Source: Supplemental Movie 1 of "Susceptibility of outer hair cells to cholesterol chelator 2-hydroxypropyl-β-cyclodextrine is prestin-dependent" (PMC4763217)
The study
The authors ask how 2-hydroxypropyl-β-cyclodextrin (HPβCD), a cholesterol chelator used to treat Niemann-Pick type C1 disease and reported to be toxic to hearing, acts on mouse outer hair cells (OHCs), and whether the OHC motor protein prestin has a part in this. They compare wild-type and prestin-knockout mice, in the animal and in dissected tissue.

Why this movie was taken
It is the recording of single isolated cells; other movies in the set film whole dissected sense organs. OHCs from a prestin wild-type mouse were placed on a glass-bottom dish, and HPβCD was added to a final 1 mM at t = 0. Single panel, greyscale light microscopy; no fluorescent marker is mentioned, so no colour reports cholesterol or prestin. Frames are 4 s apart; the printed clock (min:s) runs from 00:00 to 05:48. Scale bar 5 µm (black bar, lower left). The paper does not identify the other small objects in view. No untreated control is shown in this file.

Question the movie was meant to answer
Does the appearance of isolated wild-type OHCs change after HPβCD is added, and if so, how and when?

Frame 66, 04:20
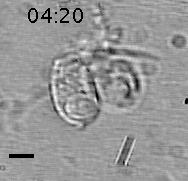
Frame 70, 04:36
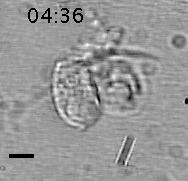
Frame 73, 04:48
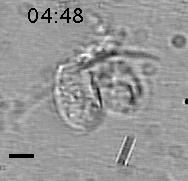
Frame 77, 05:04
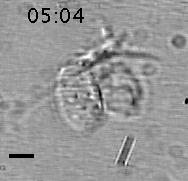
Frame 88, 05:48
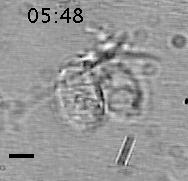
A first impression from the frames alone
Free wall loses its contrast while the wall at the cell-cell contact stays sharp and dark. Frames: from about 04:28 the rim along the free side and base fades and the base becomes hard to trace. The middle-to-lower stretch of the wall facing the neighbour keeps a strong, straight dark line to 05:48. Inference: defocus or lifting of the whole cell should soften both walls, so this asymmetry weakens simple lifting and the notes did not use it. Possible causes are cytoplasm becoming optically like the medium on the free side, local loss of free wall, two apposed membranes that keep refracting, or a tilt that leaves only the contact in focus. If the cytoplasm had become dilute throughout, the surviving contact line would reflect the neighbour or the double membrane.

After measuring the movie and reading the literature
Cell edges fade, probably because focus changed
In one pair of mouse hearing cells given cyclodextrin, the outer walls of both cells fade while the wall between them stays sharp, but the view jumps to a new focus just before, so lost focus with tilting is the likeliest cause, though leaking of the cells is not ruled out.

What could not be tested comes first. There is no focal stack, dye, untreated pair or second pair, and cell height cannot be read from this file. Everything below rests on one movie, one pair of outer hair cells (both labelled so in the source figure) and one contact wall.

Seen. The first reader's asymmetry is real. The main cell's free-wall slope falls from 44-49 grey levels per pixel before frame 66 to about 20 by frame 78, while the middle-to-lower contact wall keeps 58-84. The upper contact also blurs. Two things were missed. The neighbour's outer wall fades too, so 2 of 2 outer walls are affected. And at frame 66, in a single frame, 4 of 4 object regions outside the pair change: the left fibre broadens and debris sharpness halves. The rod and disc ignore this step, so their steadiness says nothing about focus.

Inferred. The simplest reading is a refocus at frame 66, followed by movement or tilt of the pair that leaves the shared wall near focus. In its favour, contact sharpness rises in that same frame (48 to 78), both cells shift while the left debris stays still, and the free wall broadens as it fades. That bright-field defocus changes cell brightness and loses detail is known.

Against it. The field is steady after frame 66, so the later fade needs the cells themselves to move in depth. I tested whether blur fits better than a plain loss of contrast. It does not for the main cell: scaling fits the free wall (0.36 by slope, 0.42 by amplitude) and base (0.52, 0.45) about as well as blur, and blur estimates at the base disagree (1.20 and 1.75 px). Only the neighbour (0.49, 0.73) favours blur. Granule jitter does not rise, but a control shows that measure misses jitter below about 1 px. Frame 3 did not serve as a second refocus control; there the contact, not the free wall, lost slope. Leak or dilution of the cytoplasm therefore stays open, and I lowered the focus account to about 70%.

Source paper. Fig. 5a at 5:00 shows the faded edges and persisting contact line without comment. The passages and Methods read report shortening and, in explants, rupture, with no account of focus. The two other movies show whole organs and cannot test the pattern.

I score it as a probable focus and tilt artefact. Its use is a caution: membrane or cytoplasm changes should not be inferred from this file after 04:16 without a focal stack and a leak dye.

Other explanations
1. Loss of optical contrast by leak or dilution of cytoplasm in one or both cells, with the contact surviving as a double membrane: about 22% as main cause; may coexist with defocus. For: fade is gradual, comes after the field is steady, and scaling fits free wall and base of the main cell. Against: the free wall broadens; the neighbour is not fitted by scaling; interior texture persists (spatial sd 25.0 to 22.6). Granule jitter does not rise (20.3 to 18.8), but that test is weak: added jitter of 0.25-0.5 px per frame did not raise the measure, only 1 px did (21.6 to 28.1).
2. Local loss of the free wall of one cell: about 3%. Against: the edge is still traceable to frame 88 and the neighbour fades too.
3. Double membrane refracting more, alone: about 4%. It could explain a strong contact but not the step at 66.
4. Compression or display scaling: about 1%. Against: rod and background constant.

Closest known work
Nearest opened: PMC4763217 (source): same cells, pattern visible in Fig. 5a at 5:00; it reports shortening and does not discuss edge contrast. Left as new: only the measurement that 2 of 2 outer walls fade after a one-frame field step.
PMC6849568 (passages opened): defocus in bright field changes cell brightness by sign of defocus and loses detail; different cells, no contact wall.
PMC3922779 (passages opened): cell appearance changes as the focal plane moves; broken boundaries and partial halos; a segmentation method.
PMC11831467 (passages opened): bright-field features used to track focus drift; different purpose.
PMC6151916 (passage opened): HPβCD susceptibility not due to electromotility; the passage found has no isolated-cell imaging.
Not opened (abstract openings only): PMC3194812, PMC3532434, PMC5676048, PMC8181405.

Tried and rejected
- Rod and disc as focus references: rejected, unchanged while 4 of 4 object regions step.
- Fixed-line kymographs alone: cells cross the lines; contact y108 fell 164 to 68, then rose to 122.
- Large ring box: includes neighbour wall; small box used.
- Continued stage drift for the late fade: rejected, debris steady.
- Blur versus scaling: does not discriminate for free wall and base, only for the neighbour; my earlier use of the blur fit as decisive is withdrawn.
- Granule jitter: insensitive below about 1 px.
- Frame 3 as second refocus control: not usable.
- Searches for lysis or permeabilisation contrast: nothing close.

